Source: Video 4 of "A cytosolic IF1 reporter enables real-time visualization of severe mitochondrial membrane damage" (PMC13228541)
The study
The authors wound the epidermis of living, levamisole-immobilised adult C. elegans (24 h after the L4 stage) with a UV laser, and ask how mitochondria respond and whether damaged ones can be recognised in the living animal. They study MAI-1, a worm homolog of the ATP synthase inhibitor IF1 that lacks a predicted mitochondrial targeting sequence.

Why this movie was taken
To follow MAI-1 together with a mitochondrial marker before and after a laser wound. MAI-1::GFP (green, col-19 promoter, epidermal) shows where MAI-1 is; TOMM-20::mKate2 (magenta, hyp-7 promoter) marks the outer mitochondrial membrane. No mutation or drug is mentioned. Layout: MAI-1::GFP top left, TOMM-20::mKate2 top right, merge bottom left; bottom right is empty. Spinning-disk confocal, single plane. The printed clock runs from -00:05 to 05:00, read as min:s; negative time is taken as before wounding. With 62 frames this gives about 5 s per frame (the caption instead says 5 frames per second). Scale bar 10 µm.

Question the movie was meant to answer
Do the distribution of MAI-1 and the appearance of mitochondria change after a laser wound, and if so where, when and how do the two signals relate?

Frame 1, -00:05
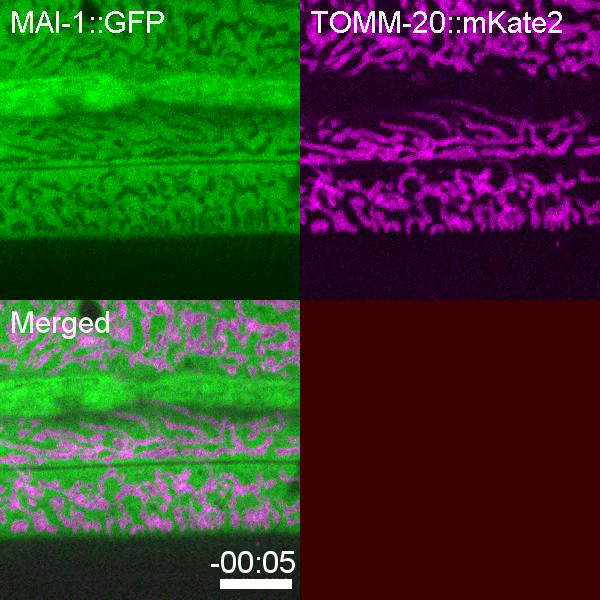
The tissue is the adult worm's epidermis, mostly hyp7, a thin syncytium beneath the cuticle whose nuclei and mitochondria share one continuous cytoplasm. With no cell borders inside it, a laser puncture can spread ions and soluble factors sideways, and the syncytium must reseal its own membrane.

Its mitochondria are healthy-looking before wounding: TOMM-20 outlines long, partly branched tubules, stretched along the body axis beside the lateral band and more tightly curled farther away. MAI-1 fills the cytosol and leaves those tubules as dark silhouettes, so at rest it is largely kept out of mitochondria, as expected for a protein without a predicted targeting sequence. The band rich in MAI-1 but lacking TOMM-20 is probably the seam, where the col-19 promoter is active and the hyp-7 promoter is not. The fine dark line alongside may be a neuronal process embedded in the epidermis.

In other systems, IF1 works inside the matrix, where it blocks ATP synthase from running backwards and burning ATP when the membrane potential collapses. The wound therefore tests whether cytosolic MAI-1 changes its relationship to damaged mitochondria, by binding their surface or entering them. No injury is visible yet, and this exclusion pattern is the baseline.

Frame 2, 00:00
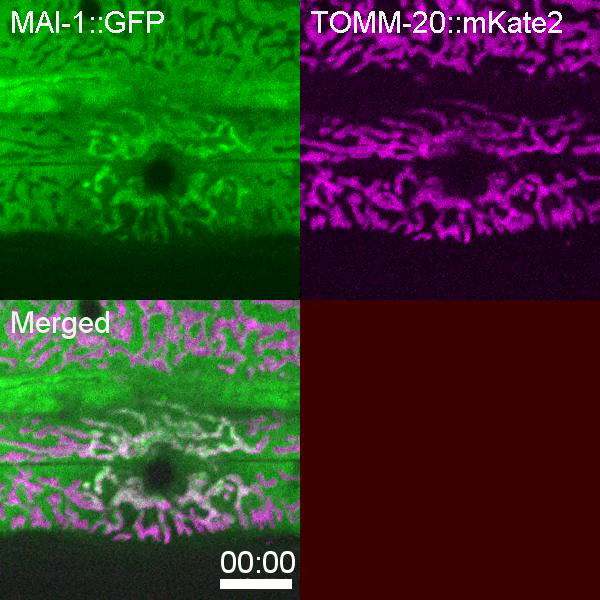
The laser has punctured hyp7 beside the fine dark line, and MAI-1 has already moved onto nearby mitochondria. Within roughly 11 µm of the dark wound core, many tubules that excluded MAI-1 now carry it along their TOMM-20-marked length, while the cytosol between them has dimmed. Capture is uneven: short mitochondria at the epidermal margin nearest the wound, only about 8 µm away, still carry little. One frame interval is too short for new synthesis, so existing cytosolic protein has probably been captured. Total MAI-1 in this plane also falls by about an eighth, and the presumed seam loses about a third of its signal beside the wound, so some protein is probably escaping through the puncture.

TOMM-20 is faint and blurred at the wound margin, but most MAI-1-positive mitochondria remain tubular, so recruitment does not require prior fragmentation. More distant tubules, including those across the presumed seam, still exclude MAI-1; their distance alone could explain this. The epidermal margin nearest the wound bulges outward by about 1 µm, a mechanical response to the puncture.

The local halo suggests a signal spreading from the puncture, possibly Ca2+ influx, depolarisation or direct laser damage to mitochondrial membranes. Overlap at this resolution cannot separate binding to the outer surface from entry into the matrix.

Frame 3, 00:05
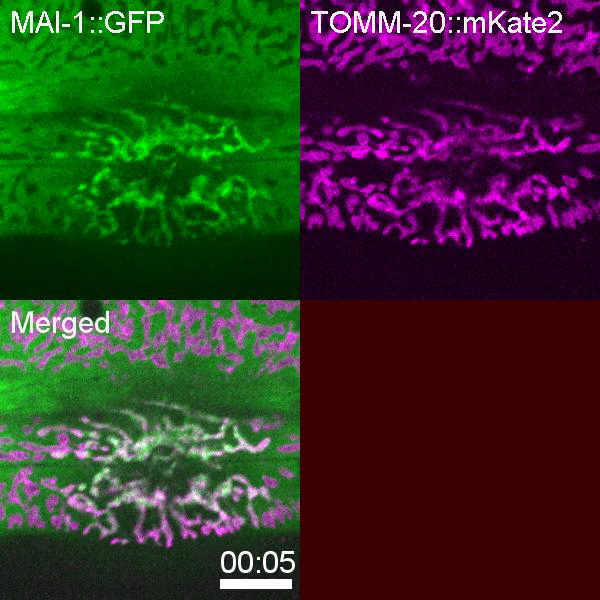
MAI-1 capture is spreading outward through hyp7. The zone of MAI-1-positive mitochondria has grown from roughly 11 to about 15 µm along the body axis, and more tubules toward the outer edge of this strip now carry it. Tubules already positive stand out more sharply as the cytosol around them dims further. Capture alone cannot account for that dimming, because total MAI-1 in the plane falls by another fifth even inside the capture zone; leakage through the open puncture is the likely route. Bleaching is a poor explanation, since hyp7 across the seam lost only about 4% over the previous interval and about 17% over this one. An advance of several µm in 5 s suggests a spreading signal, such as Ca2+ or depolarisation, or delayed binding, more than instantaneous laser damage alone.

Just beyond the positive zone, several mitochondria now look shorter and rounder, yet still appear as dark silhouettes in MAI-1. Shape change and recruitment therefore seem separable: near the wound tubules recruit while still long, farther out some round up first. Mitochondria across the presumed seam still exclude MAI-1.

The wound core is no longer an empty disc; faint curved MAI-1-positive material lies there, probably displaced membrane or mitochondrial remnants. The presumed seam has dimmed too, to less than half its starting level beside the wound and less steeply farther along, as if its soluble pool were draining toward the injury.

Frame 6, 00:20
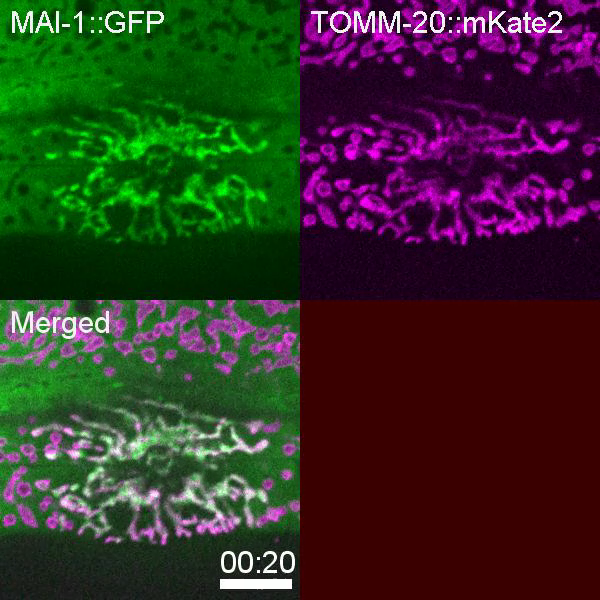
Hyp7's mitochondria have split into two populations. Beyond the MAI-1-positive zone, tubules shorten and round up over these 15 s, many into swollen spheres whose TOMM-20 appears as a ring around a dim interior. They remain dark holes in MAI-1, so fragmentation and swelling are not enough to recruit it. Near the wound, positive mitochondria stay mostly long and branched, perhaps too damaged to remodel.

Rounding also reaches hyp7 across the presumed seam, where MAI-1 is still excluded, so the shape-changing signal travels farther than recruitment. Earlier work on worm epidermal wounds linked rapid fragmentation to Ca2+ and MIRO-1 (PMC7044169), a plausible route here.

The MAI-1 front has almost stalled: it gains a few µm on one flank, reaching about 17 µm, and little on the other. That weakens a freely spreading signal as the sole explanation; recruitment may instead need a local damage threshold, such as severe depolarisation or membrane permeabilisation. Inside the zone capture continues strongly: MAI-1 on the tubules stands about half as far again above the cytosol as it did at 00:05. Total MAI-1 in the plane is now about two-thirds of its starting level, but the fall is slowing, as expected if leakage is easing while capture goes on.

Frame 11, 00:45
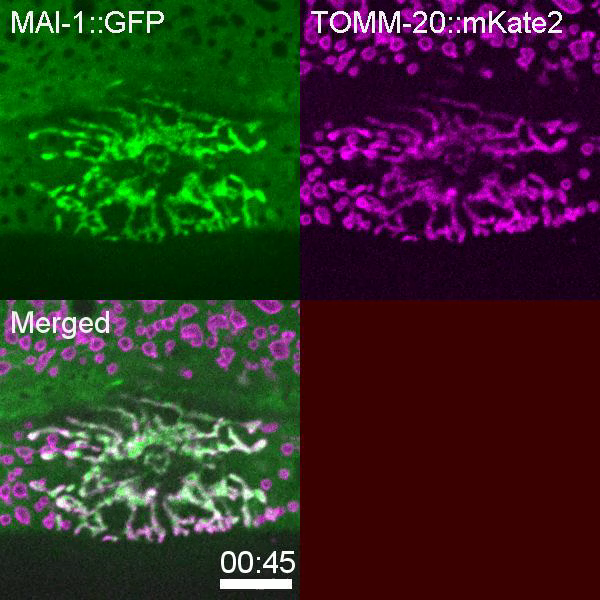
Recruitment has nearly stopped spreading, but the mitochondria already reached are still filling. Hyp7's MAI-1-positive zone barely grows over these 25 s: a few short mitochondria at one edge and a rounded one at the other begin to turn positive, with rounded, MAI-1-negative neighbours close beside them. Meanwhile MAI-1 on the positive tubules rises by about 40% over the surrounding cytosol, so how far capture reaches and how much each mitochondrion takes up run on different clocks. The sharp, mixed border fits a damage threshold crossed by individual mitochondria better than a signal still spreading.

Across the seam, clumped, irregular mitochondria resolve into more separate swollen spheres with TOMM-20 rims, and MAI-1 still avoids them. Near the wound, the positive network keeps its long, branched shape. MAI-1 is strongest relative to TOMM-20 near the core and weaker along the outer fringe, so capture looks graded; local weakness of TOMM-20 near the laser site could exaggerate this.

A small MAI-1-bright rod without TOMM-20 sharpens within the seam, about 12 µm from the wound. It is probably a seam mitochondrion, unlabelled by the hyp-7 promoter, which would mean recruitment is not confined to hyp7. The core remnant is now a clearer ring, possibly a curled mitochondrion.

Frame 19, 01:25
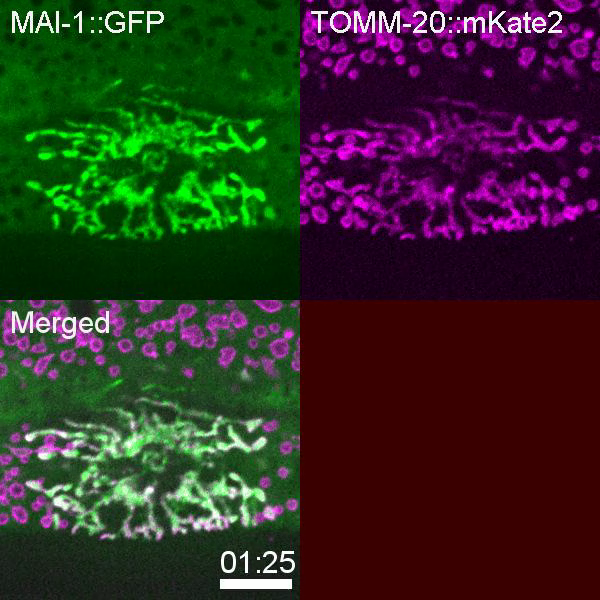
Recruitment has changed from an advancing front to slow filling plus a few individual conversions. MAI-1 on the positive tubules rises by about another third over the surrounding cytosol in these 40 s. A rounded mitochondrion at the edge of hyp7's positive zone, faintly positive at 00:45, gains MAI-1 steadily with its TOMM-20 little changed, and a TOMM-20-positive body on the far side of the seam strengthens too. Both lie about 17 µm from the core, near the earlier limit. Rounded neighbours remain negative, including a cluster among positive tubules, so distance alone does not decide capture. Mitochondria probably cross a damage threshold at different times, some after swelling; rounding neither guarantees nor prevents recruitment.

A second thin MAI-1-bright filament without clear TOMM-20 emerges in the seam, strengthening the case for recruitment to seam mitochondria.

The positive network keeps its branched shape and the distant swollen spheres persist, so neither population visibly recovers. Cytosolic MAI-1 dims even far from the wound, while total MAI-1 inside the zone rises. Uniform bleaching cannot produce opposite changes, so soluble protein is probably moving through the shared cytoplasm toward the mitochondria that capture it, with bleaching at most adding to the loss.

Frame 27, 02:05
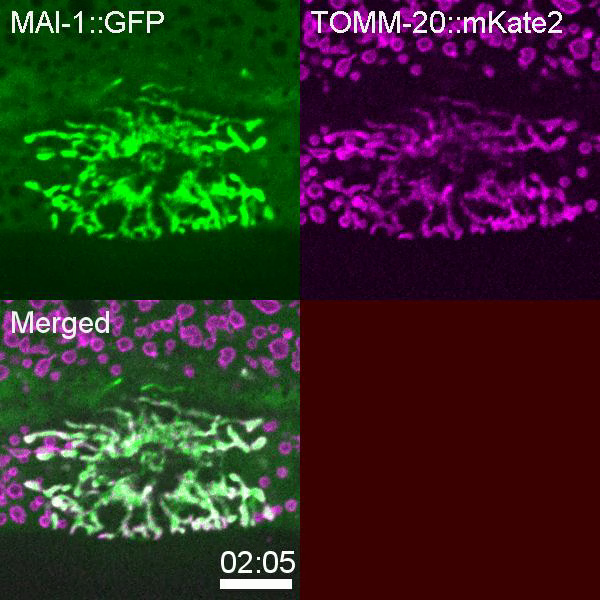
Hyp7 has settled into a near-steady pattern: the MAI-1-positive zone keeps its boundary over these 40 s, while mitochondria inside it continue to accumulate MAI-1. Short mitochondria along the outer fringe of the positive network, which carried little MAI-1 relative to TOMM-20, now show more of it, and the rounded body that converted at the edge brightens further. Capture therefore looks gradual within each mitochondrion, limited perhaps by progressive membrane damage or a shrinking soluble pool.

The cluster of swollen, negative mitochondria lying among positive tubules still excludes MAI-1. Cytosolic protein surrounds these neighbours too, so the difference probably lies in the state of each organelle, such as its potential or membrane integrity.

In the seam, the thin filament stands out more clearly and remains without obvious TOMM-20, consistent with continued recruitment there. Positive tubules stay branched, distant spheres stay swollen and the core ring persists, with no visible release of MAI-1 or shape recovery by two minutes.

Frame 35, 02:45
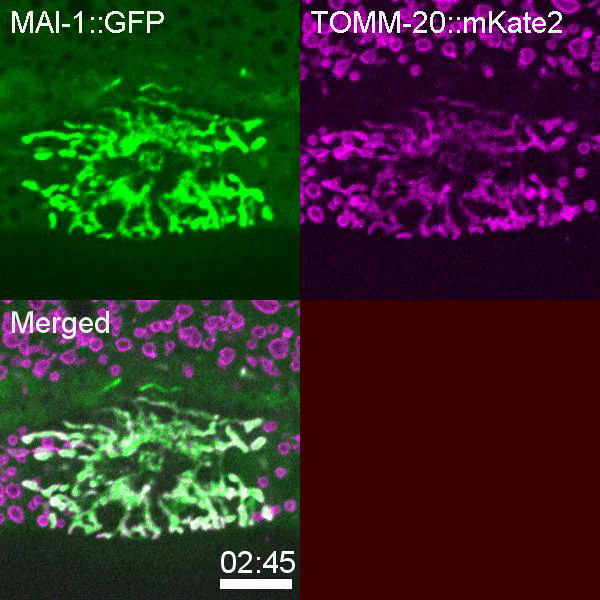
Hyp7 holds the same two mitochondrial populations over these 40 s, while the positive zone keeps filling at a slower pace: MAI-1 on its tubules rises by about a tenth over the surrounding cytosol. The short mitochondria along its outer fringe, opposite the seam, gain more MAI-1 relative to TOMM-20. TOMM-20 there stays steady, so this is a real gain of MAI-1. The rounded mitochondrion at the edge also goes on brightening. I see no clear new conversion at the border.

The swollen cluster among positive tubules still excludes MAI-1, as do the spheres just outside the zone and across the seam. Cytosolic MAI-1 still surrounds these spheres, so supply alone is unlikely to set the boundary; organelle state remains the better explanation. Swollen mitochondria that stay negative for more than two minutes have probably kept some barrier or potential that the positive ones lost, but neither is measured here.

Most of the positive network, the seam filaments and the core ring keep their shape and their MAI-1, so any release must be slow or balanced by rebinding. One exception is the tip of a positive branch at the border, which now stands apart from its stem in MAI-1, with TOMM-20 thinning at the gap; it may be pinching off, or its neck may be leaving the plane. Mitochondrial recovery is not evident.

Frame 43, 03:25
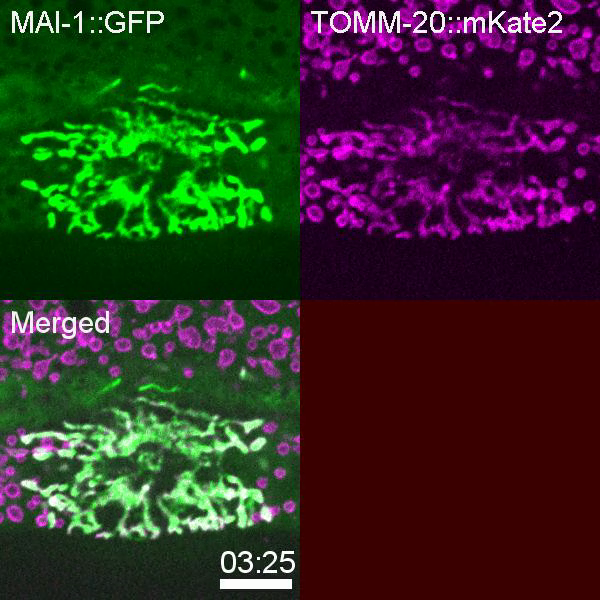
Hyp7's pattern is set, but its positive mitochondria are still taking up a little MAI-1, about 5% more over the cytosol in these 40 s. I see no clear new conversion, no loss of MAI-1 from a positive mitochondrion, and no advance of the border. The brightest tubules are clipped in the display, so the gain is probably larger than it looks. The seam filament without obvious TOMM-20 also brightens and can be followed slightly farther along its length, which fits slow continued capture.

Both mitochondrial populations are now almost motionless. Positive tubules keep nearly all their branches and ends, apart from the one tip at the border that stays separate from its stem. Across the seam a row of small swollen spheres stays lined up without separating further or rejoining. The rapid remodelling of the first minute has therefore stopped, not reversed.

Continued net gain on positive mitochondria fits tight binding or trapping inside, but exchange with the cytosolic pool could be hidden beneath it; photobleaching recovery would be needed to tell. The negative cluster among positive tubules still holds out, so close contact with MAI-1-positive neighbours does not spread recruitment on this timescale.

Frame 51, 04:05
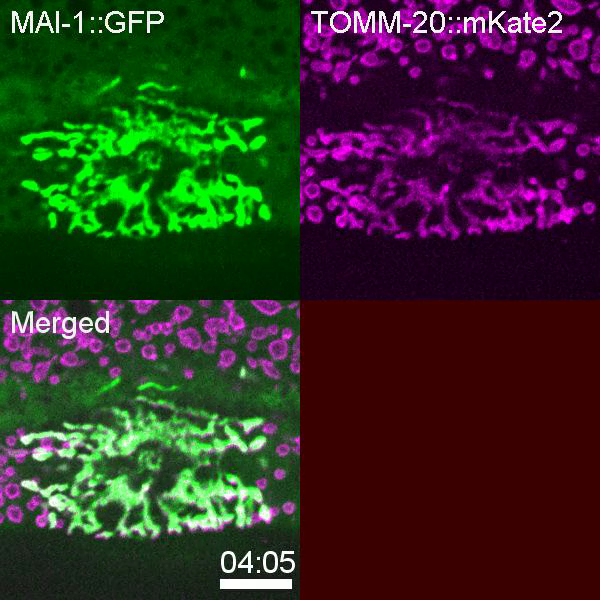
Hyp7's border stays fixed, and filling of the positive mitochondria has slowed to a few percent over these 40 s. I see no new mitochondrion converted and no MAI-1 release. The positive network keeps its branches, the swollen mitochondria across the seam keep their TOMM-20 rims, and the negative cluster among positive tubules still excludes MAI-1. More than four minutes after wounding, the two states therefore look durable, which argues against a brief depolarisation that recovers and lets MAI-1 go, although potential is not measured.

MAI-1 and TOMM-20 look displaced from each other by about 0.2 µm in this frame, as if the worm moved between the two channel exposures. The strength of TOMM-20 on the positive tubules does not change, so the apparent mismatch is neither loss of the outer membrane nor separation of MAI-1 from it. There is no sign of mitochondrial clearance.

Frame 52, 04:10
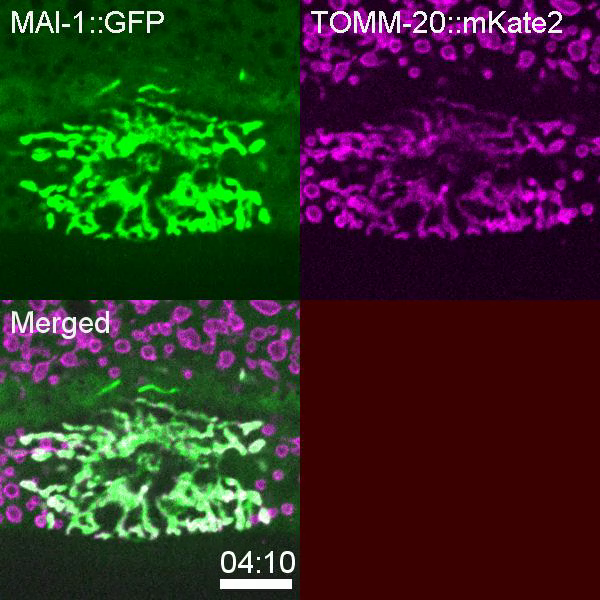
Hyp7 holds its pattern: in these 5 s no further mitochondrion captures MAI-1, none releases it, and the border stays in place. The positive tubules keep the same branches and ends, and the swollen, TOMM-20-rimmed mitochondria beyond them and across the seam still exclude MAI-1. The whole tissue slips sideways by a fraction of a micrometre, probably a slight movement of the immobilised worm, so the small differences in the core ring are best read as a change of focus rather than remodelling.

MAI-1 and TOMM-20 line up again on the positive tubules, and TOMM-20 there is as strong as it was 5 s earlier. Proteins that had truly separated would be unlikely to realign this quickly, so the offset at 04:05 was most likely worm movement. The outer membrane marker therefore still accompanies MAI-1 on most captured mitochondria, with no sign that they are being dismantled or cleared.

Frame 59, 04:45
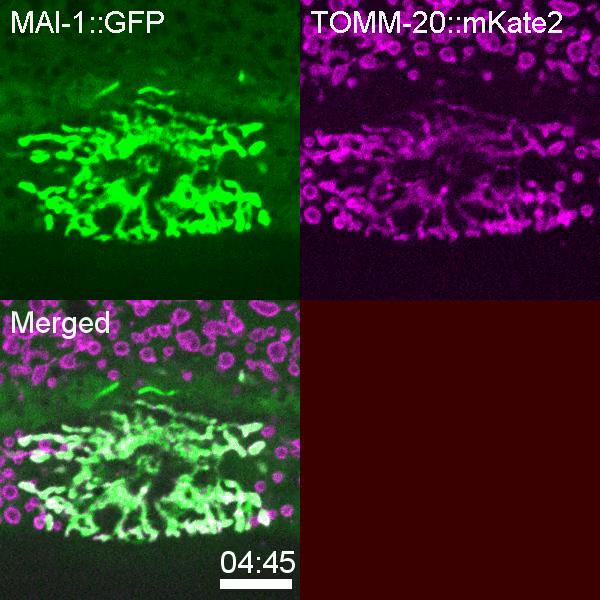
Hyp7's border is unchanged over these 35 s: I see no newly converted mitochondrion, no release and no advance, and MAI-1 on the positive tubules rises by only 2 to 3%. Positive tubules keep their branches, while the swollen mitochondria outside the zone, across the seam and in the small cluster among positive tubules keep their TOMM-20 rims and still exclude MAI-1. The seam filaments and the core ring also persist.

The epidermis shifts by about 0.3 µm near the wound and 0.5 µm across the seam, with captured and uncaptured neighbours moving together. This is probably slight worm movement or tissue relaxation. Mitochondria on opposite flanks do not converge on the wound, so contraction is not evident here; in other work on this epidermis, actin rings around wounds are still measured an hour after injury (PMC7044169).

Nearly five minutes after wounding, MAI-1 therefore still marks a stable local set of mitochondria. That fits lasting damage better than a passing signal, although neither membrane potential nor integrity is measured.

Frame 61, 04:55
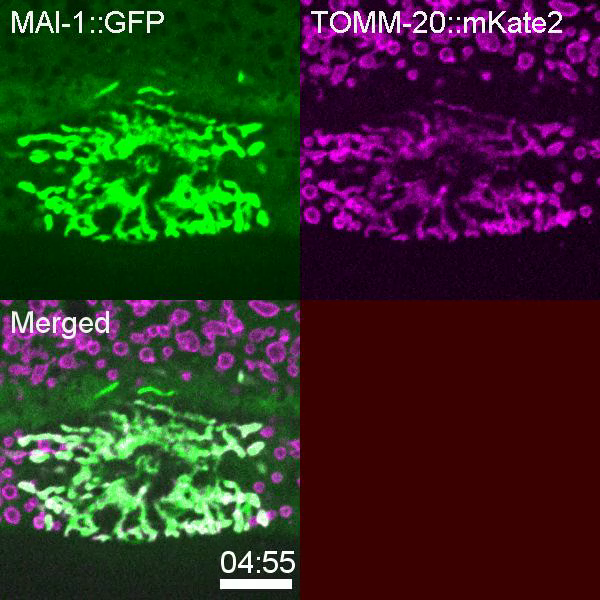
Hyp7 remains unchanged over these 10 s, with no mitochondrion newly capturing MAI-1, none releasing it, and no movement of the border. The positive tubules keep their branches. Swollen mitochondria outside the zone, across the seam and in the small cluster among positive tubules still show TOMM-20 rims and exclude MAI-1.

Midway, the tissue slips slightly and TOMM-20 on the positive tubules briefly looks fainter and a little offset from MAI-1, but by 04:55 the two overlap again. A change that reverses within 5 s is probably worm movement between the two channel exposures, or focus, rather than MAI-1 separating from the outer membrane.

Captured mitochondria therefore still carry both proteins nearly five minutes after wounding. Whether MAI-1 sits on their surface or inside remains unresolved.

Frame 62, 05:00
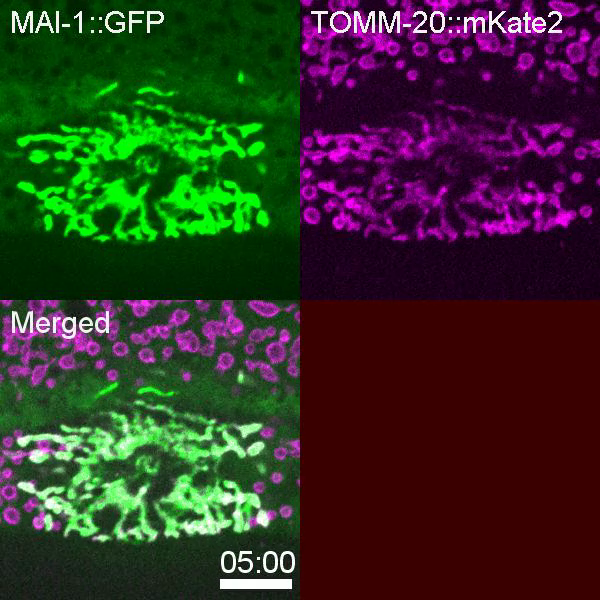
Hyp7 ends the movie with its pattern fixed: over these last 5 s no mitochondrion captures or releases MAI-1, the border holds, and the positive tubules keep their branches and TOMM-20. The swollen, TOMM-20-rimmed mitochondria outside the zone and across the seam still exclude MAI-1.

Across five minutes, cytosolic MAI-1 moved onto mitochondria near the wound within one frame interval and spread for seconds. It then filled them ever more slowly and stayed, while the cytosol across the seam lost about three-quarters of its signal. Mitochondria farther out rounded and swelled, mostly without capturing it, so MAI-1 marks a local mitochondrial state rather than fragmentation itself.

One possible explanation is that the swollen mitochondria kept an inner membrane intact enough to draw in water, whereas the positive ones became leaky at once, could not swell, and exposed MAI-1 binding sites such as ATP synthase. Companion movies of similar wounds lend support: mitochondria nearest the wound promptly lose a matrix GFP and their potential but keep TOMM-20 and an ATP synthase subunit, while some swollen ones farther out keep matrix GFP and regain potential. The link to MAI-1 binding remains a guess here, and sub-mitochondrial localisation of MAI-1 would test it.

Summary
Hyp7 is an epidermal syncytium, so its mitochondria share one cytoplasm and a puncture can affect many of them. Before wounding (-00:05), MAI-1 is cytosolic and largely excluded from long TOMM-20-marked tubules. By 00:00, many tubules within about 11 µm of the puncture carry MAI-1, too fast for new synthesis; existing protein has probably been captured from the cytosol. Total MAI-1 in the plane falls by about a third by 00:20, so much of the soluble pool probably leaks out as well. The positive zone reaches about 15 µm by 00:05 and about 17 µm by 00:20, then nearly stops. Positive tubules mostly stay branched, while mitochondria farther out, including across the presumed seam, round up and swell by 00:20 and mostly exclude MAI-1. A few mitochondria near the border turn positive individually between 00:20 and 01:25. Filling lasts much longer: MAI-1 on positive tubules has about half its final contrast at 00:45 and about nine-tenths at 02:45, and still creeps up until about 04:45. The pattern then holds to 05:00, without visible release, shape recovery or clearance. This fits lasting local damage above a threshold, but neither membrane potential nor integrity was measured here.

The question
Yes, both change. MAI-1 moves from cytosol to mitochondria near the wound within one frame interval (compare -00:05 with 00:00), and its signal follows TOMM-20-marked tubules through 05:00. Mitochondrial shape changes mainly outside this zone, where tubules become TOMM-20-rimmed spheres by 00:20 that remain MAI-1-negative at 02:45 and 05:00. MAI-1 therefore marks a local subset of mitochondria, and fragmentation alone does not predict capture. The movie answers where, when and how the signals relate clearly for this single wound. It answers only partly what this means: it cannot show whether captured mitochondria are depolarised or leaky, or whether MAI-1 sits on their surface or inside. Companion movies with a potential dye fill part of that gap: MAI-1 builds up where potential stays lost and not on mitochondria that recover it.

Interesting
First, mitochondria nearest the wound stay tubular while distant ones swell. Severe damage may make inner membranes too leaky to swell, whereas distant mitochondria take up ions and water. The pattern is clear; the cause is a guess, though in companion movies mitochondria nearest the wound lose a matrix GFP and potential at once while keeping TOMM-20. Imaging a matrix marker and matrix Ca2+ together with MAI-1, with and without MIRO-1, would test it.

Second, swollen negative mitochondria persist beside positive ones (00:20 to 05:00), suggesting that each organelle crosses a threshold independently. I am fairly sure of the mixture, less so of the threshold, since depth could contribute. Graded laser doses, z-stacks and a potential dye would help.

Third, the presumed seam loses much of its bright MAI-1 by 00:20, first and most steeply beside the wound, and filaments without obvious TOMM-20 appear in it and brighten to the end. Seam mitochondria may capture MAI-1 too, while its soluble pool leaks away; a loss this local and sudden is hard to explain by bleaching. I am moderately sure of the mitochondrial identity and unsure whether the seam itself was punctured. Seam-specific mitochondrial and inert cytosolic markers would separate these.

